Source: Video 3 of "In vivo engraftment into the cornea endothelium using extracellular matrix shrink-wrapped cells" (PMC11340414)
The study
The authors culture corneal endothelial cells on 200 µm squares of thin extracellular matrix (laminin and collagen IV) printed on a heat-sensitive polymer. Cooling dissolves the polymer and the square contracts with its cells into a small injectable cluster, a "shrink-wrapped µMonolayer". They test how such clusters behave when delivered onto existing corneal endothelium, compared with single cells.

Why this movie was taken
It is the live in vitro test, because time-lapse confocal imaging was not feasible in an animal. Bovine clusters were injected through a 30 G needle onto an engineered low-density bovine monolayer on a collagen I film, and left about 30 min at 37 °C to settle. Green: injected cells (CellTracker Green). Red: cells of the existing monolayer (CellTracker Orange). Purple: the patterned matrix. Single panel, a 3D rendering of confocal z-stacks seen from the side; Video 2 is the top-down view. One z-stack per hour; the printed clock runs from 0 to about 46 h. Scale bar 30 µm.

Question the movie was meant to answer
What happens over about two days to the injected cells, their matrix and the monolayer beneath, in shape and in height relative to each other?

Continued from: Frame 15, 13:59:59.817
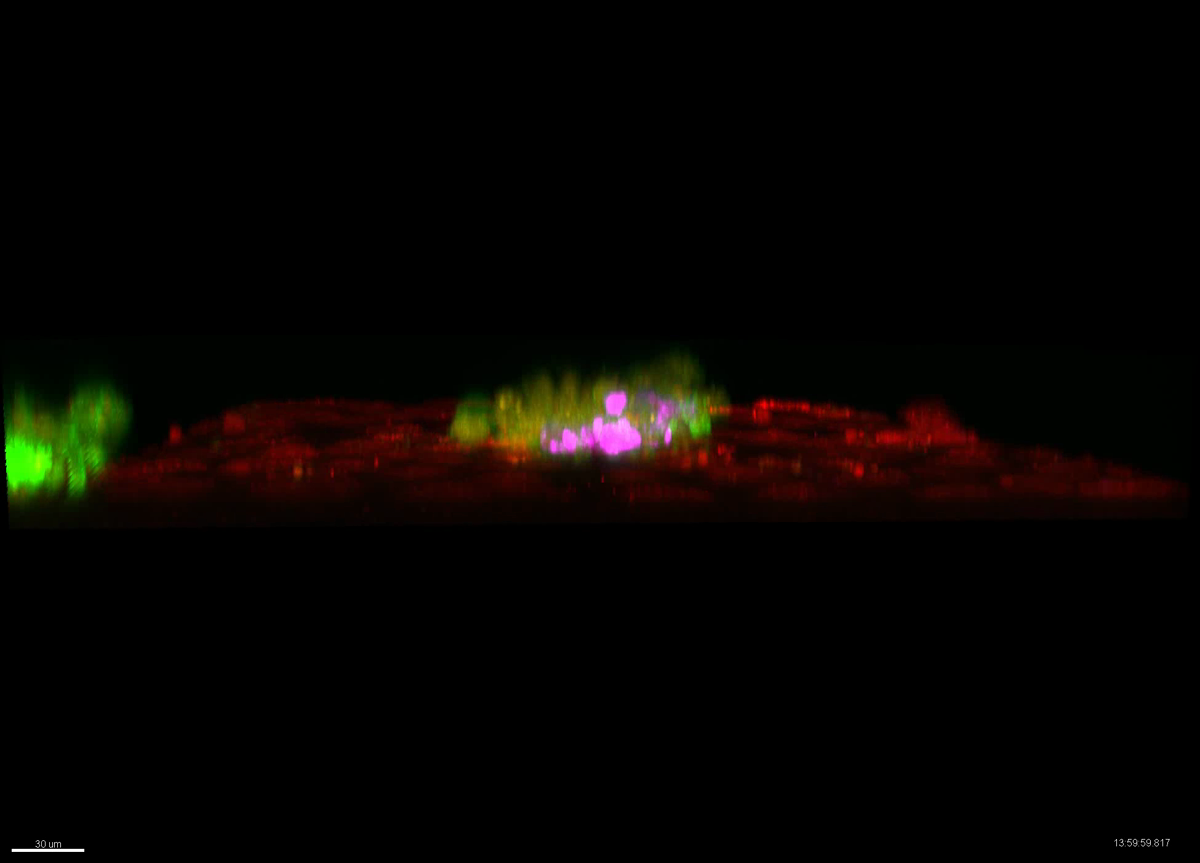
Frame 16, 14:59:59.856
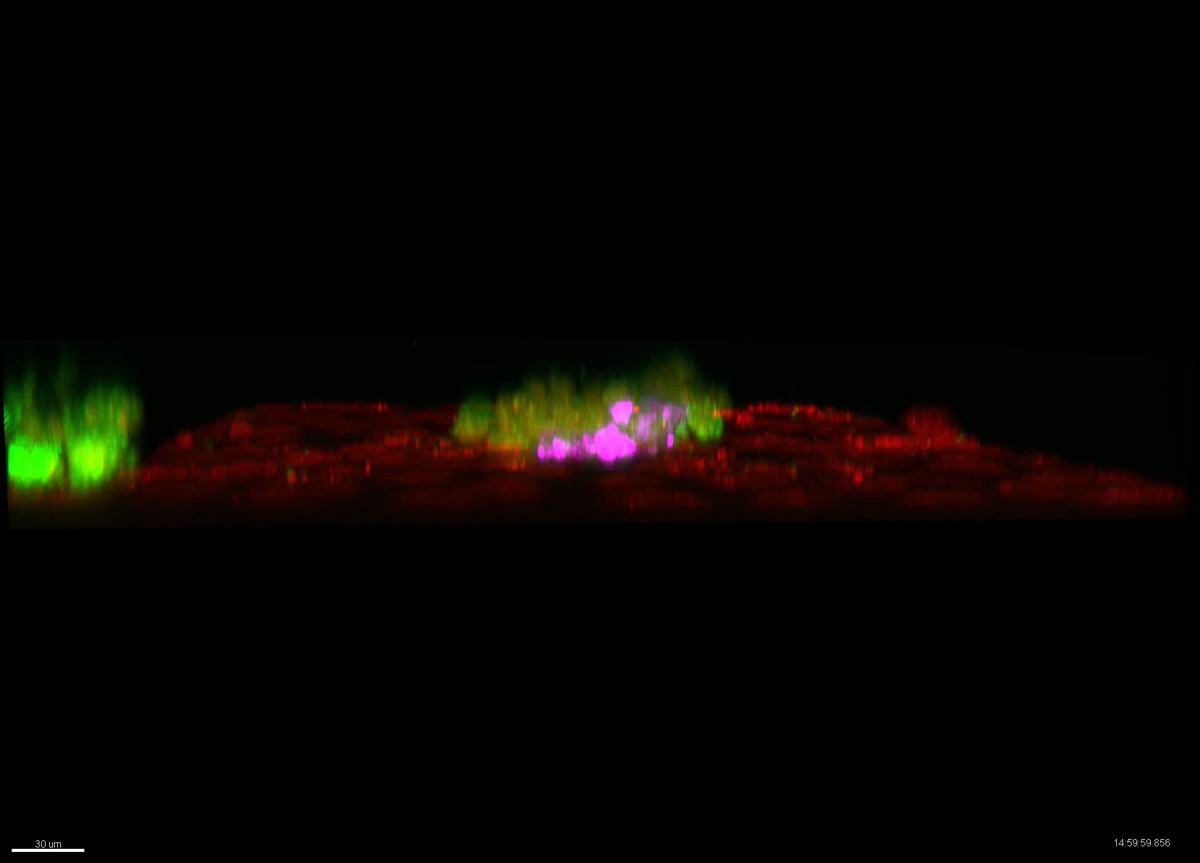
The central cluster has stalled overall, while the loose cluster at the field edge is still reorganising. The central footprint stays near 115 µm and its summit does not visibly sink beyond the shared drift. Both matrix levels sit 3–4 µm lower, but nearby host landmarks drop by about 2–3 µm too, so this is mostly shared drift. What remains is a small shear: the basal patches and upper piece move 1–4 µm in opposite directions, compatible with integrin-based pulling or slight rolling. On one flank a cell rich in CellTracker Green now stands out, about 12 µm wide.

In the field-edge cluster, a bright mass about 10 µm across now lies low beneath the lobe that was raised an hour ago, and the margin advances only 3–4 µm. A cell may have moved down from the pile, or rolled in from outside the volume. Sheared slices there at 14 h, now largely gone, suggest those cells moved during acquisition and have since slowed.

Both small round host bodies remain close to the sheet, and the newer one protrudes less. Neither has left it, so shedding is not shown. No host opening is evident.

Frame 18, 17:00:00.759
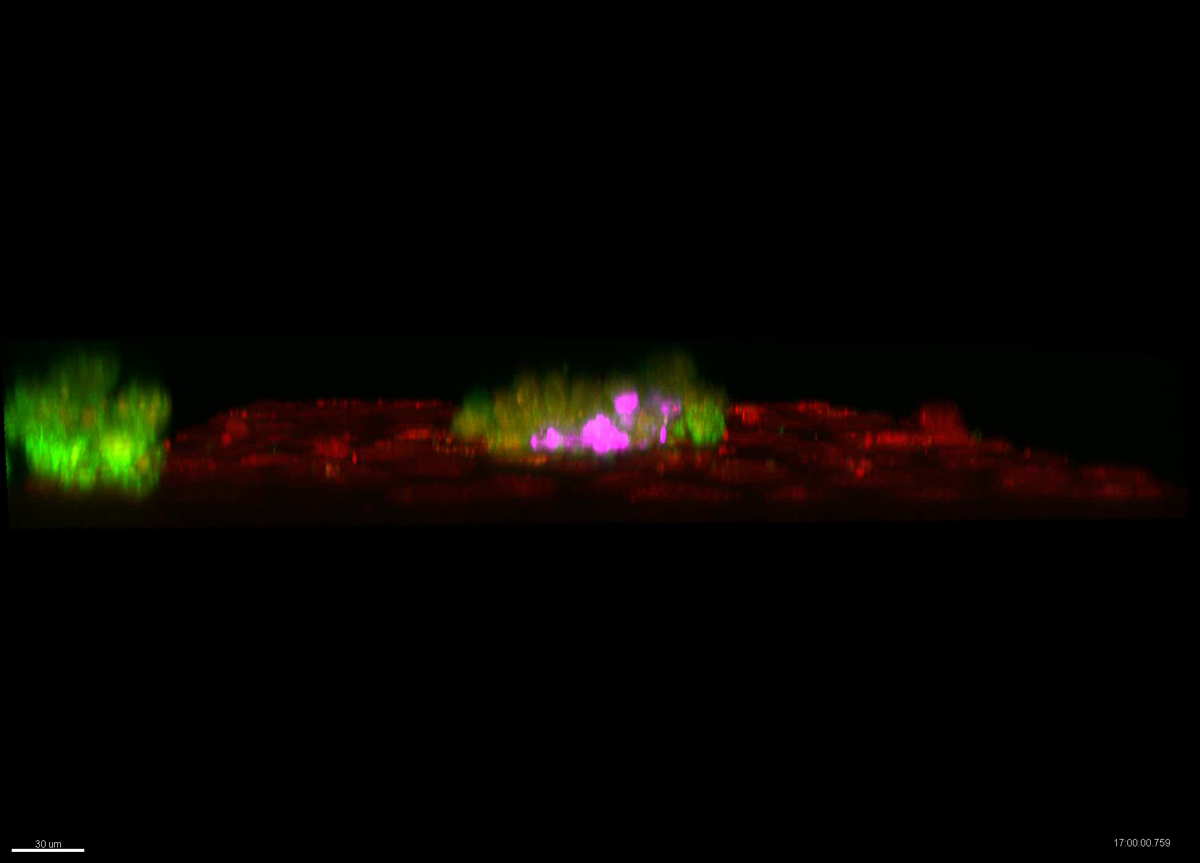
The central cluster still sits on the host sheet without visibly entering it, while the field-edge cluster is moving as a unit. Its margin and two brightest masses all advance about 7–8 µm, more in the first hour than the second, and the gap between the masses closes. A dark gap opens behind them at the edge of the volume, so this is mainly travel with some compaction. Host cells in that half of the field drift the same way by about 3–4 µm, so the sheet probably carries part of the motion, and the rest shows that cohesion still exceeds the cluster's hold on the host. My suggestion that its cells had slowed was premature.

The central footprint stays near 115 µm. Its matrix appears 3 µm higher, but host landmarks rise similarly, reversing the earlier drift. The basal patches shift 2–4 µm against the upper piece, and the fine mesh beside it thins to a few strands. Continued shear with fixed margins favours cells pulling matrix over rolling.

Ahead of the field-edge cluster, a small round host body moves about 15 µm toward a nearly fixed neighbour, crawling or loosely carried. No host opening is evident.

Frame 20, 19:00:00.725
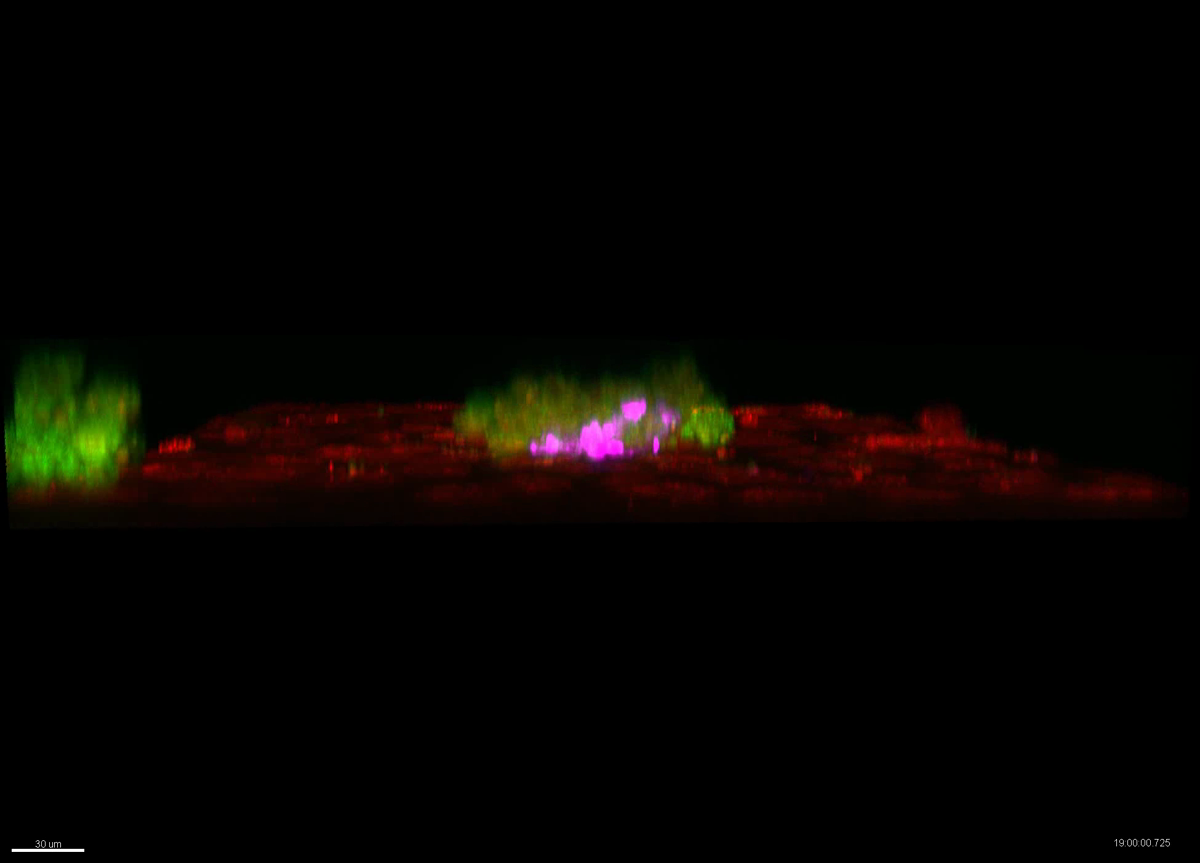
The field-edge cluster has reversed course, so it still lacks a lasting hold on the host sheet. Its margin withdraws about 5 µm and then 3–4 µm, undoing the previous advance, and the dark gap behind it closes while nearby host cells continue 3–4 µm the other way. The brightest mass retreats about 5 µm in the first hour but little in the second, so the cluster shifts mostly as a unit and then deforms. Return along the same path, against the drift of the host, fits a loose, cohesive aggregate rocked by medium or elastically tethered better than directed crawling. Beside the retreating edge, part of a host cell with coarse, punctate CellTracker Orange is now visible at the field boundary. It may be entering from outside.

The central cluster holds near 115 µm, and its slight sinking mostly matches host drift. One flank cell and the upper matrix shift about 3 µm the same way while the base barely moves, suggesting slow internal rearrangement over a steadier base. No injected cell visibly enters the sheet.

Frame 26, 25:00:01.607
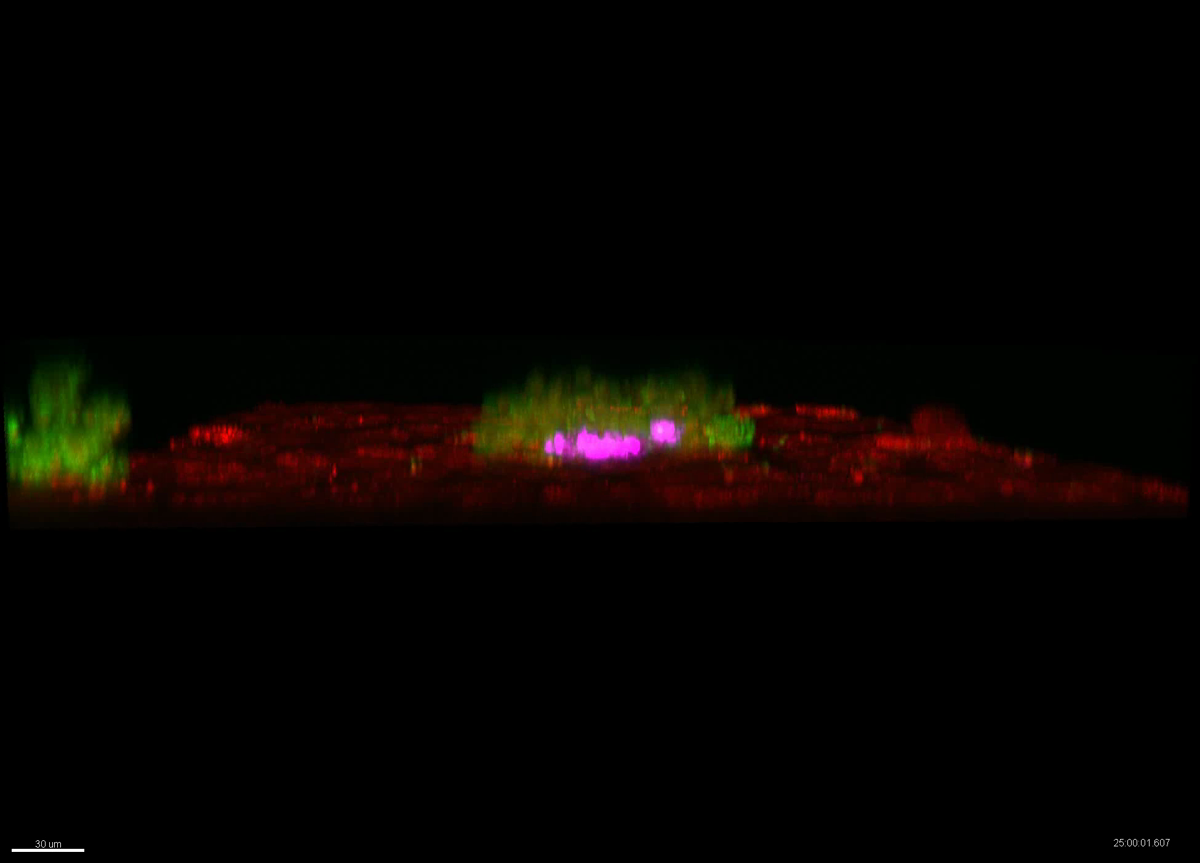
The central cluster is lowering onto a steadier base, and its matrix is collapsing into a flat basal band. The upper piece sinks about 8–9 µm, mostly after 23 h, and shifts about 10–13 µm sideways, while the basal patch moves only about 3–4 µm and elongates; the host rim stays level. Cells settling and pulling matrix together through integrins could explain this, with some tilting. The highest peak drops about 5 µm. On one flank, a cell rich in CellTracker Green broadens from roughly 15 to 18 µm and settles as a low block at the level of the sheet, the best candidate so far for an injected cell spreading. The outline shifts 6–8 µm, but the footprint stays near 118 µm, so the cluster as a whole does not spread wider.

The field-edge cluster withdraws about 10 µm by 21 h, then recovers about 7 µm by 25 h, slowing after 22 h. It remains tall and not clearly anchored.

The punctate host cell beside it comes fully into view from beyond the field edge and moves about 17 µm toward the central cluster, so crawling looks likely, although a shared shift at 21–22 h could include a medium push. Integration is still not evident.

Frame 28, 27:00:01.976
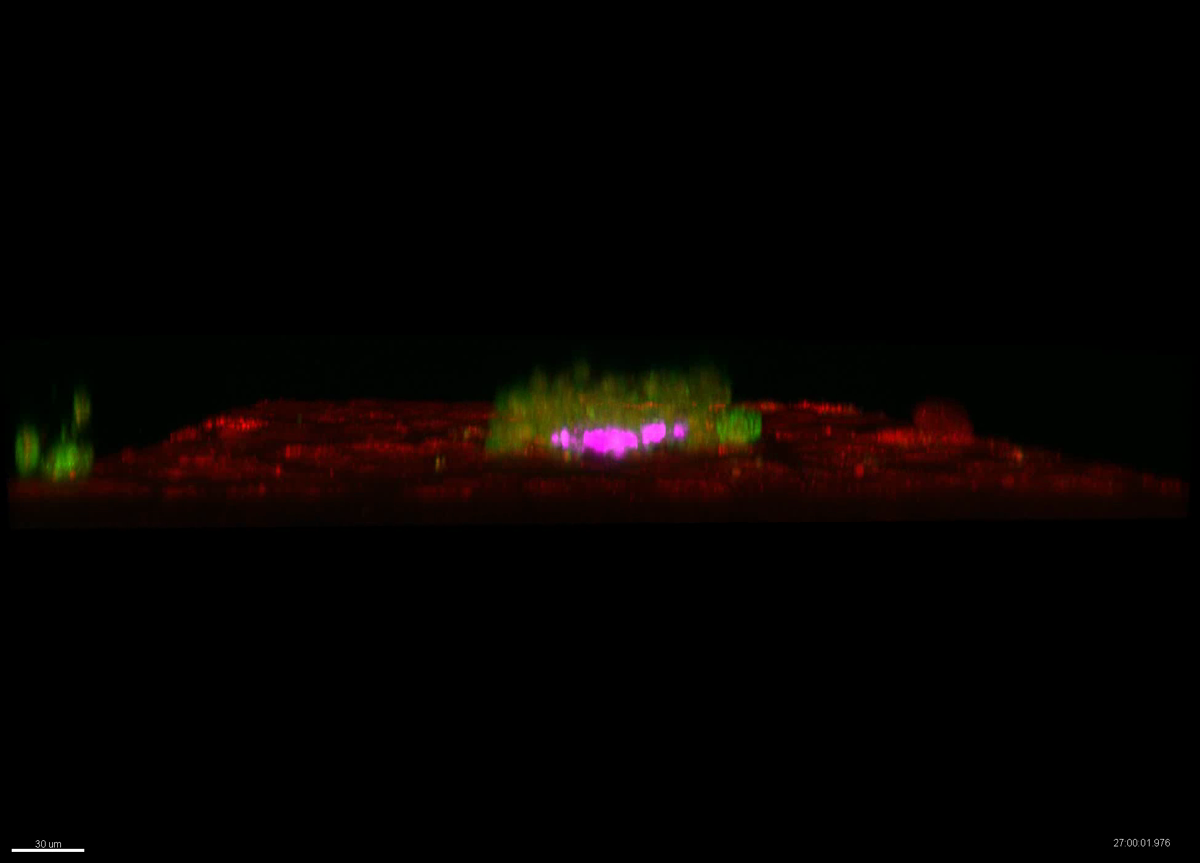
The two clusters now differ sharply: most of the field-edge cluster leaves view, while the central one stays and consolidates its matrix. At the field edge, the margin withdraws about 3 µm in the first hour as the tall part thins. In the second hour most of the mass vanishes, leaving two low rounded remnants and a small raised one. Because the central cells' CellTracker Green holds, this is not fading; the mass probably slid or swung beyond the edge of the imaged volume, so its hold on the host is weak, but detachment is not shown. The host layer left behind shows no clear opening.

In the central cluster, the upper matrix piece moves 4–6 µm toward the basal patch within the first hour, then stops, leaving a nearly level band. Cells pulling through integrins fits. The footprint narrows slightly to about 115 µm and the summit does not fall, so flattening has paused.

Near the field edge, the punctate host cell moves several micrometres further toward the central cluster and pulls clear of a small round host body that stays put. From the side the two run together and could pass for one stretching cell, but the advance of one alone strengthens the crawling reading.

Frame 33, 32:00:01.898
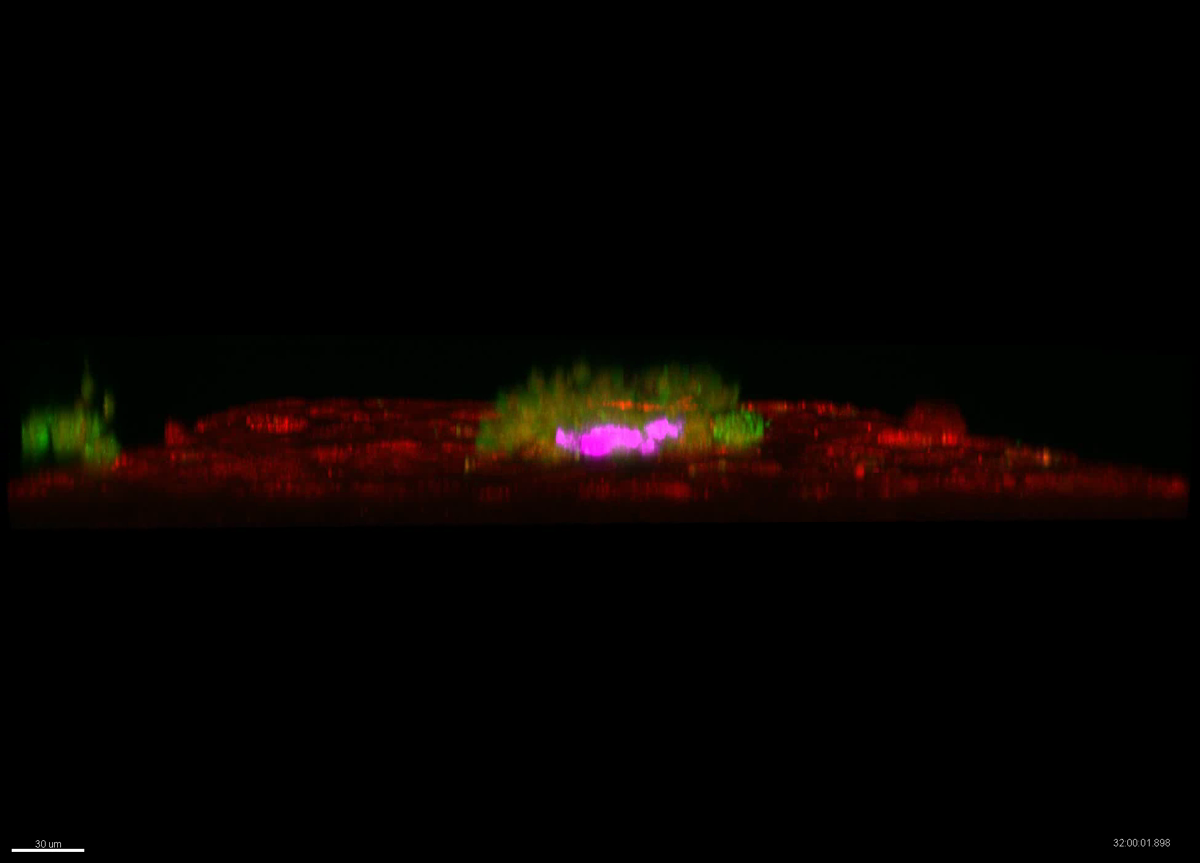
The field-edge cluster comes back, so it was still in one piece just beyond the imaged volume. Its mass returns by 29 h, with the margin advancing roughly 8–9 µm. The tall lobe then thins to narrow spires by 31–32 h, while the low margin retreats slightly and advances again. This suggests a cohesive, loosely held aggregate, tethered or rocked by medium, that has not anchored durably.

The central cluster keeps its place. Its separate matrix pieces gradually join into a nearly continuous band, narrowing from about 55 to 51 µm. It shortens by a similar amount in depth, which fits integrin-based contraction and not mere turning. The footprint stays near 115–118 µm and the summit does not fall. CellTracker Orange crossing the cluster lines up with the host's far rim, so it is probably host seen through or over it, not mixing.

Near the field edge, the punctate host cell continues toward the central cluster, while the small round body beside it moves about 10 µm the other way from 29 h. They are separate bodies parting, not one cell dividing.

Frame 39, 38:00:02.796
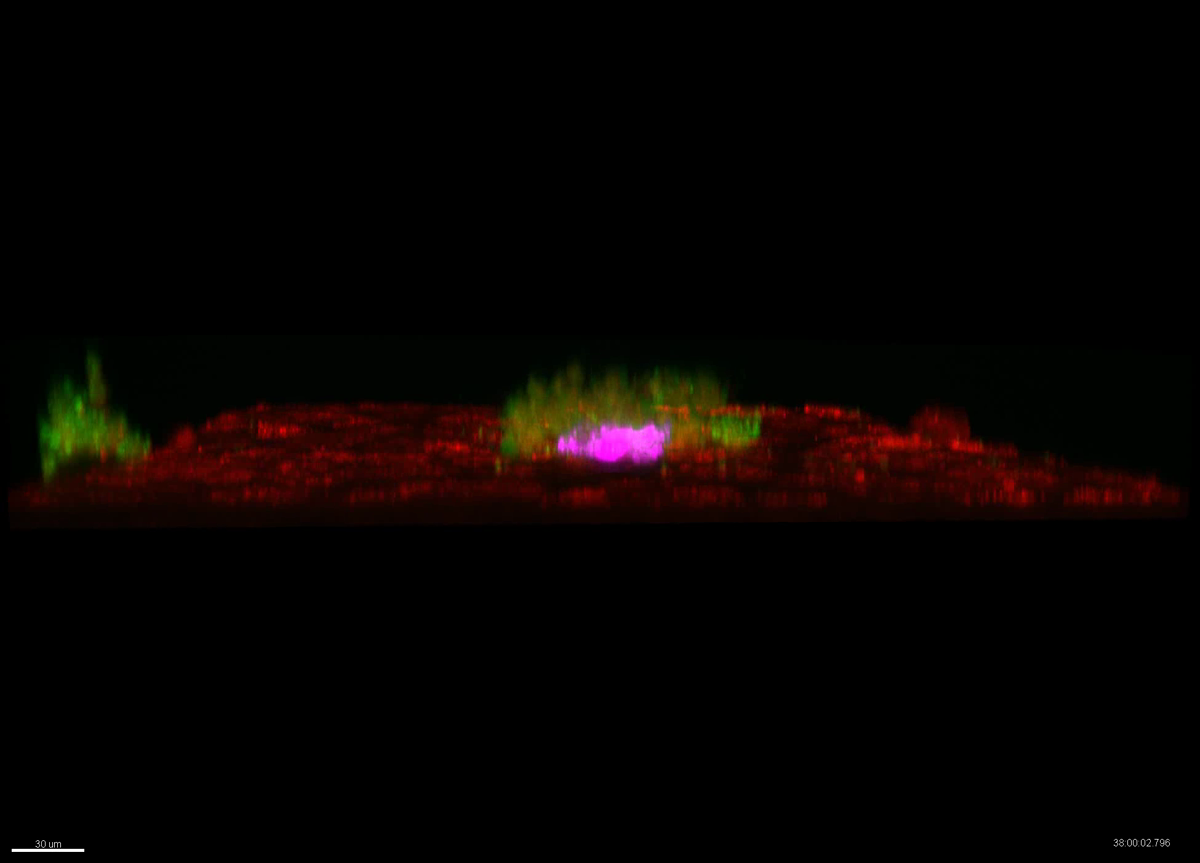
The central cluster is tightening rather than spreading, so cohesion still outweighs its outward hold on the host sheet. One flank draws in steadily by about 8–10 µm, of which host drift explains roughly 2 µm, while the opposite flank barely moves. The footprint falls from about 118 to 108 µm along this axis, yet the summit neither rises nor sinks. The matrix band shortens from about 53 to 46 µm as its raised end fills in and merges with the main patch, most clearly in the last hour, while its other end stays nearly fixed. Actomyosin tension acting through cadherin junctions and integrins could shorten both together, although cells flattened too thin to resolve here could also make the retreating flank look narrower.

The field-edge cluster wobbles, then advances about 4–6 µm, mainly over the last two hours. Its rear comes off the volume edge while its tall spire moves only a few micrometres, so it still shifts and deforms without durable anchoring. No injected cell visibly enters the sheet, and no host opening is evident.

